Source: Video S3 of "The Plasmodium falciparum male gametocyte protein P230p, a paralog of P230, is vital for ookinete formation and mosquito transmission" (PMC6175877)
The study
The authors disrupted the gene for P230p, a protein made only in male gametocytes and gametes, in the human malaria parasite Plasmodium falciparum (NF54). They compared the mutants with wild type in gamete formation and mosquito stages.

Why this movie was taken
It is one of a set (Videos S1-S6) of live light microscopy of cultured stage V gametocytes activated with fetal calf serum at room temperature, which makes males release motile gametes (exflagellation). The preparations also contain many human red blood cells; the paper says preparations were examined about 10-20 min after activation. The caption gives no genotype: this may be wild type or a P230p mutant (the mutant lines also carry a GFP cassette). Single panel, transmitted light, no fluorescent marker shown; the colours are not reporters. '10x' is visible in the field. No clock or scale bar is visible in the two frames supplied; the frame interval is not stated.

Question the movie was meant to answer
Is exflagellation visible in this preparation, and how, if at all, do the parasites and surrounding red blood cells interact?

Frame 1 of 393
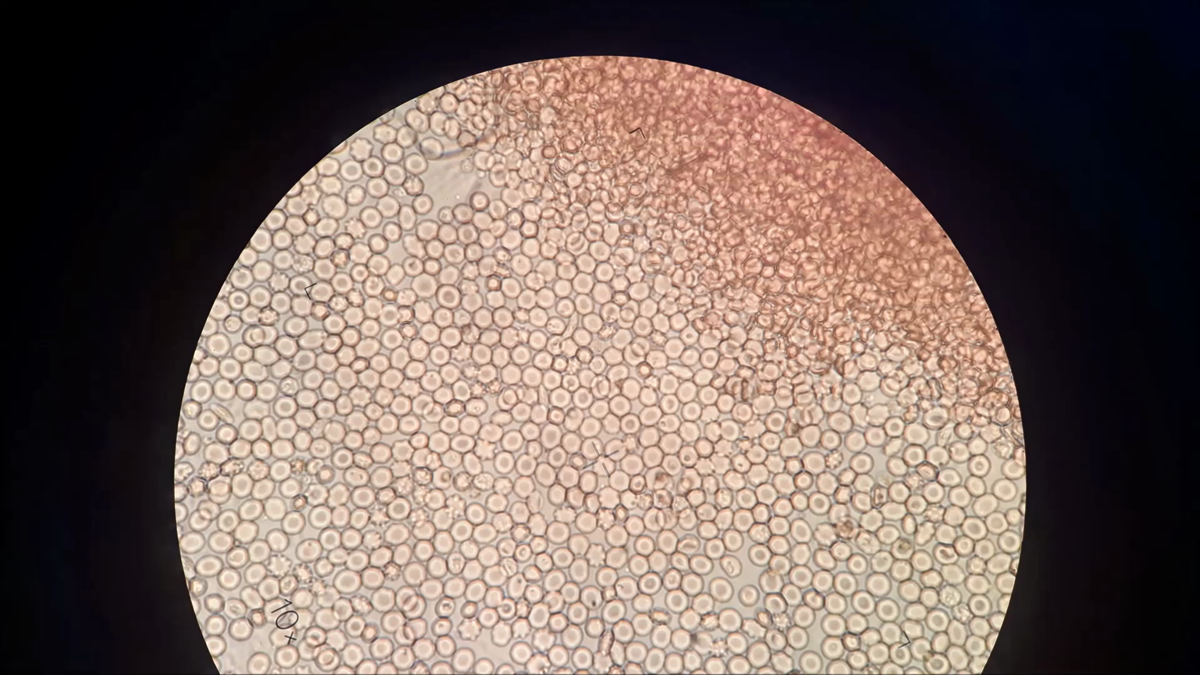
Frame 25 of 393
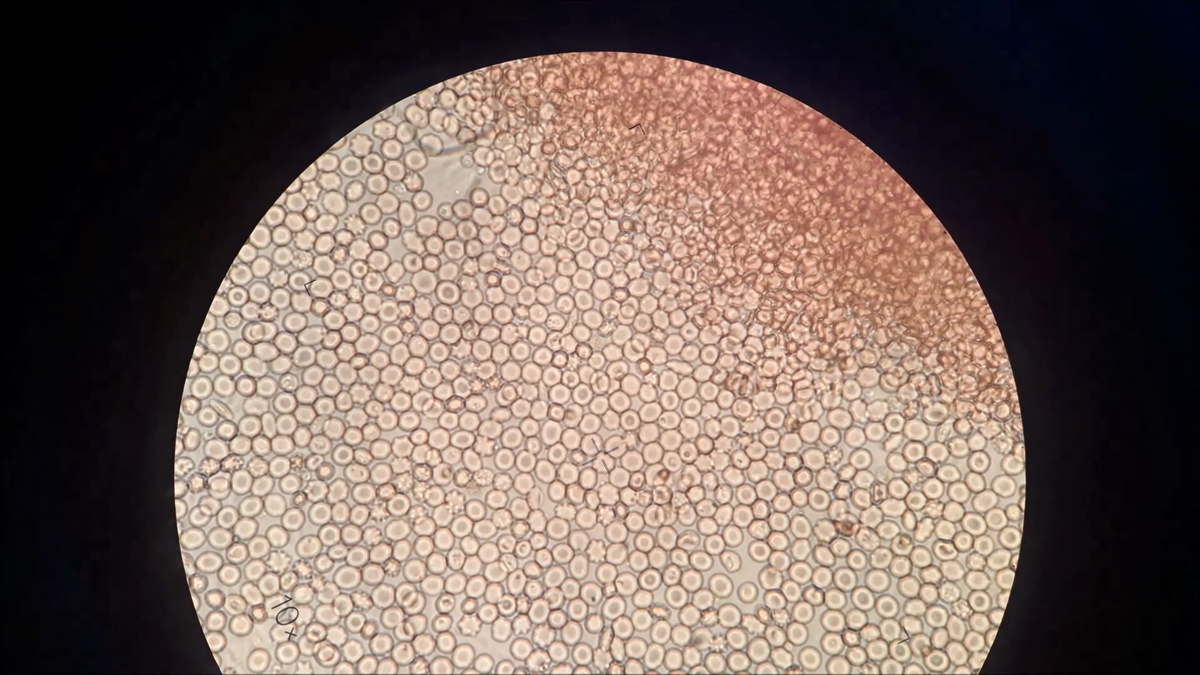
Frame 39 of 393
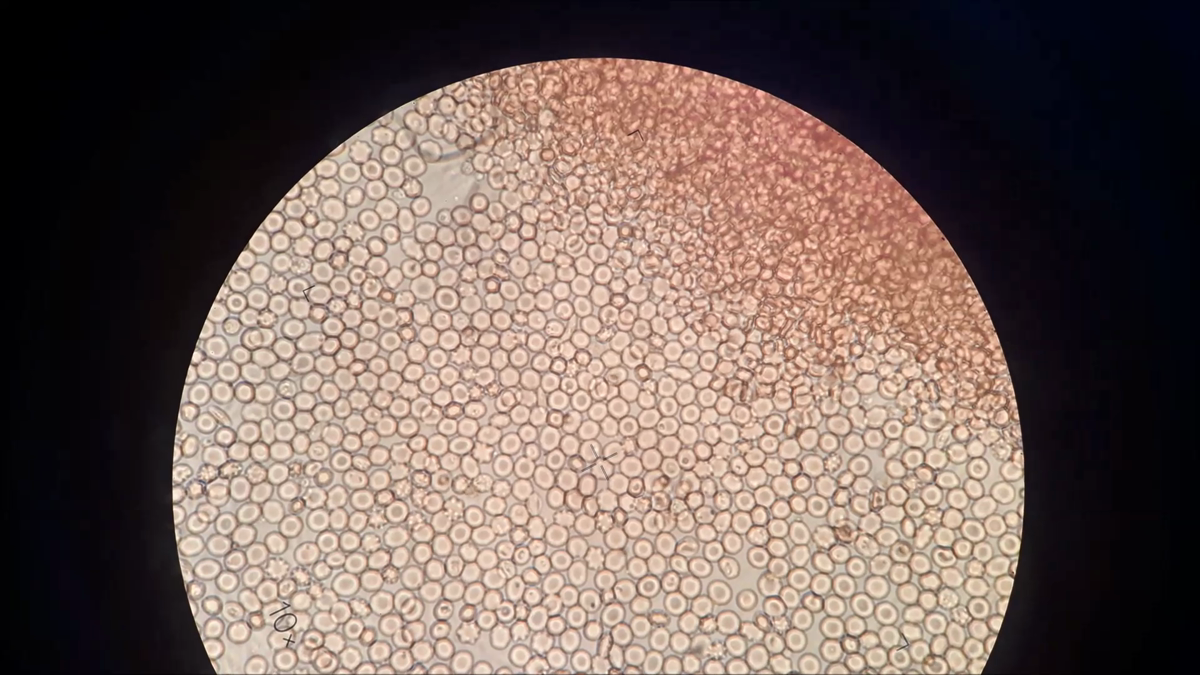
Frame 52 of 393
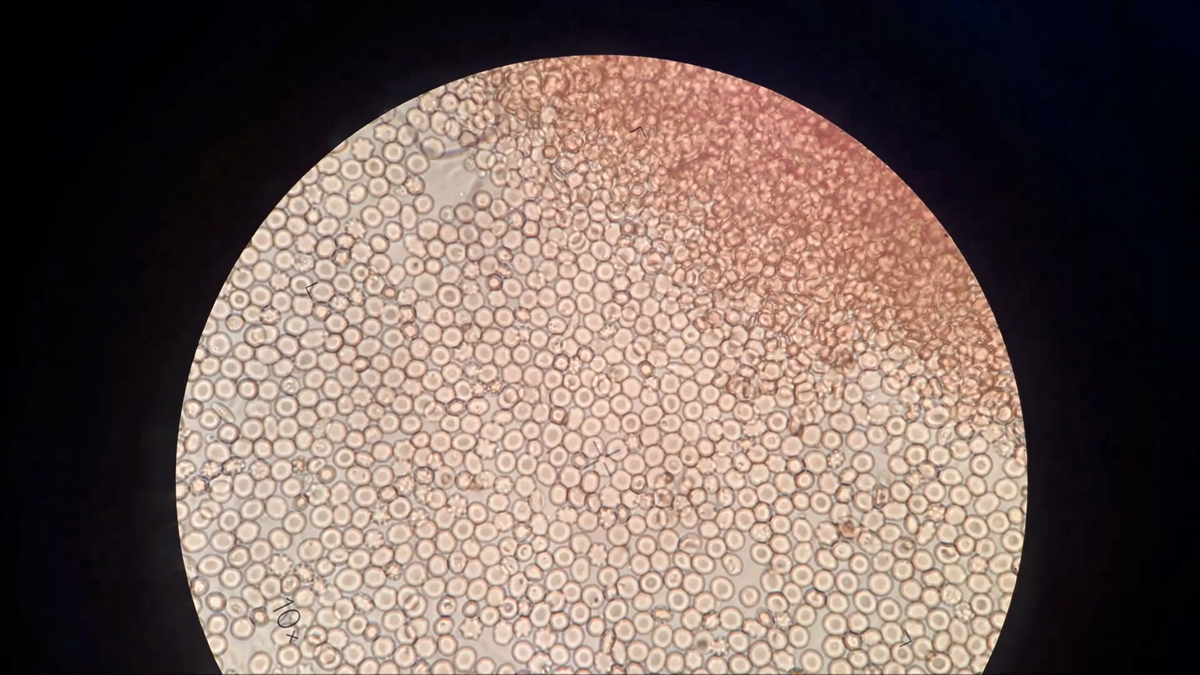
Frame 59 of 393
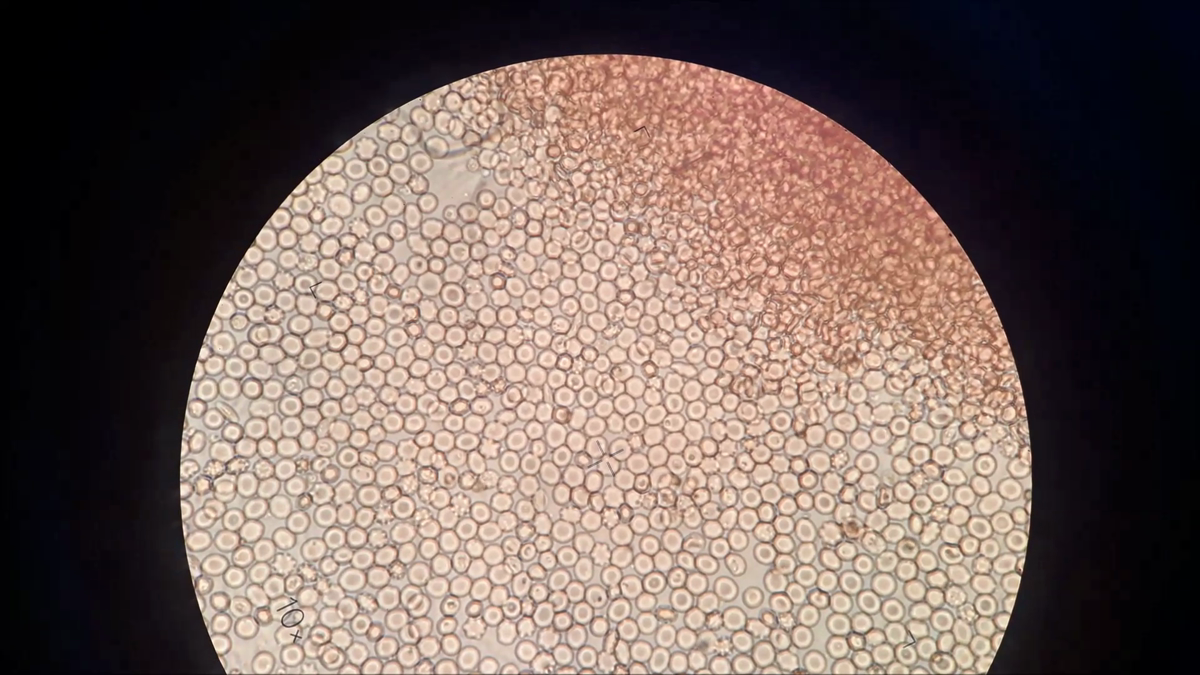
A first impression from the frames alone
Small dark bodies cross red cells without dragging, rocking or gathering them. Frames show about ten compact dark bodies moving separately over and between discs that keep their neighbours. One crosses a whole disc and leaves it by the far rim (about frames 257-390), and no rosette forms anywhere. From established knowledge, exflagellating P. falciparum males often bind red cells and form centres, and males lacking the related protein P230 do not attach. Inference: these may be males whose gametes beat without binding, as would be expected if a male surface 6-cysteine protein were missing. The genotype is not stated and no gamete is resolved.

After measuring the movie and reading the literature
Malaria males wriggle without gathering red cells
In one movie, about eleven small dark moving bodies, most likely malaria males, wander over and between red blood cells without pulling them into clumps, while companion movies show red cells being dragged into clusters; this is the difference the source paper itself reports between its mutant and normal parasites.

When P. falciparum males are activated they release beating gametes, and in wild type these normally stick to nearby red cells and draw them into clumps called exflagellation centres. The first reader saw dark bodies in this movie that did not, and guessed that a male surface protein might be missing.

Limits first. No caption or supplement text I found gives this movie's genotype, nothing labels DNA or axonemes in it, and its time base is unknown. One claim fails: at 1 of 14 foci an edge-on disc pivots, and my displacement test cannot see pivoting.

The rest holds. After drift correction, motion sits at discrete foci. Eleven are compact dark bodies that change shape and move; none sits in a clump. The named body stays by the oval cell to about frame 256, wanders inside the next disc's outline, turns back at least once, and reaches the far rim at about 382-388.

Neighbours stay put. Ten of the eleven bodies could be tested and none had a neighbouring window shifted by more than 4 px: 0 of 1,795 window-frames in all before frame 242 and 0 of 2,088 after frame 250. The same code on Video S1, at similar scale, found 21-43% of close windows shifted, so it detects dragging when present.

By eye, three of three other movies without clusters (S4-S6) show lone active bodies, and S1-S2, probably one field, show clumps with moving cells. The displacement score is not clean in S5 and S6: one disc tilts in S5, and in S6 the body and its threads move over bare background while red cells stay in place. S6 helps identity: a similar small pigmented body carries thin beating threads.

The interpretation agrees with the paper's headline result. P230p-deficient males exflagellate but do not attach to red cells or form centres, and Videos S1-S6 are cited for it. Figure 2c circles wild-type centres and marks lone mutant males; Figure 3 shows mutant males with flagella. The related P230 defect was already known.

That this movie is a mutant is inferred from phenotype and video order; that missing P230p is the cause comes from the paper's genetics. Wild type filmed too early remains the main rival, though unlikely with eleven active bodies and no clump. The only detail beyond the paper is one body's long stay within one disc, which weak contact or trapping could equally explain. A sound reading, already reported.

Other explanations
1. Wild-type males before centres form: about 0.04. For: no genotype or clock. Against: 0 of 11 clustered would be unlikely if >90% form centres, though early timing could still do it; no clusters in S4-S6 either.
2. Crowding alone prevents clusters: about 0.02. For: S3 is packed. Against: S1 is packed and clustered; S5 and S6 are sparse without clusters.
3. Contaminants, platelets or Brownian debris: about 0.01 for the bodies as a whole; individual ones, such as the pale body at (469,163), may be. For: no marker. Against: dark contents, shape change, travel, S6 threads.
4. Drift, focus or compression artefact: <0.01. Motion persists after registration and far windows are still: 0 of 4,900 and 0 of 5,556 moved >4 px.

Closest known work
PMC6175877 (source, opened): same phenotype and same movies; it counts centres, I measured neighbour displacement. Nothing of substance is left as new beyond one body's path. PMC9788556 (opened at passages): cites Eksi et al. 2006 that Pfs230-deficient males cannot bind red cells or form centres, and shows anti-Pfs230 nanobodies lower centre numbers; same outcome, different protein or treatment. Eksi 2006 not opened. PMC9574792 (not opened; abstract): P230 critical for red cell binding during exflagellation.

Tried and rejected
Displacement measure on the other movies at half scale, windows moved >4 px per focus: S2 70/215, 81/220, 18/230, 0/215; S4 0/220, 4/80, 0/210; S5 0/210, 15/170; S6 46/220, 24/220. S5 and S6 therefore go against a simple 'no movement' reading. By eye, S5's movement is at one tilting disc; in S6 the nearest red cells keep their places while the body and its threads move over bare background, where matching is unreliable. The measure also gives some movement far from foci in S5 (40/9,965), S6 (5/10,485) and S2 (50/7,335), so it is a fair comparison only between S3 and S1. 'No rocking anywhere' rejected. Failed runs: checks, redone as 18, 24 and 20. Foci counts in S4 and S6 include debris and out-of-plane cells and are not counts of males.

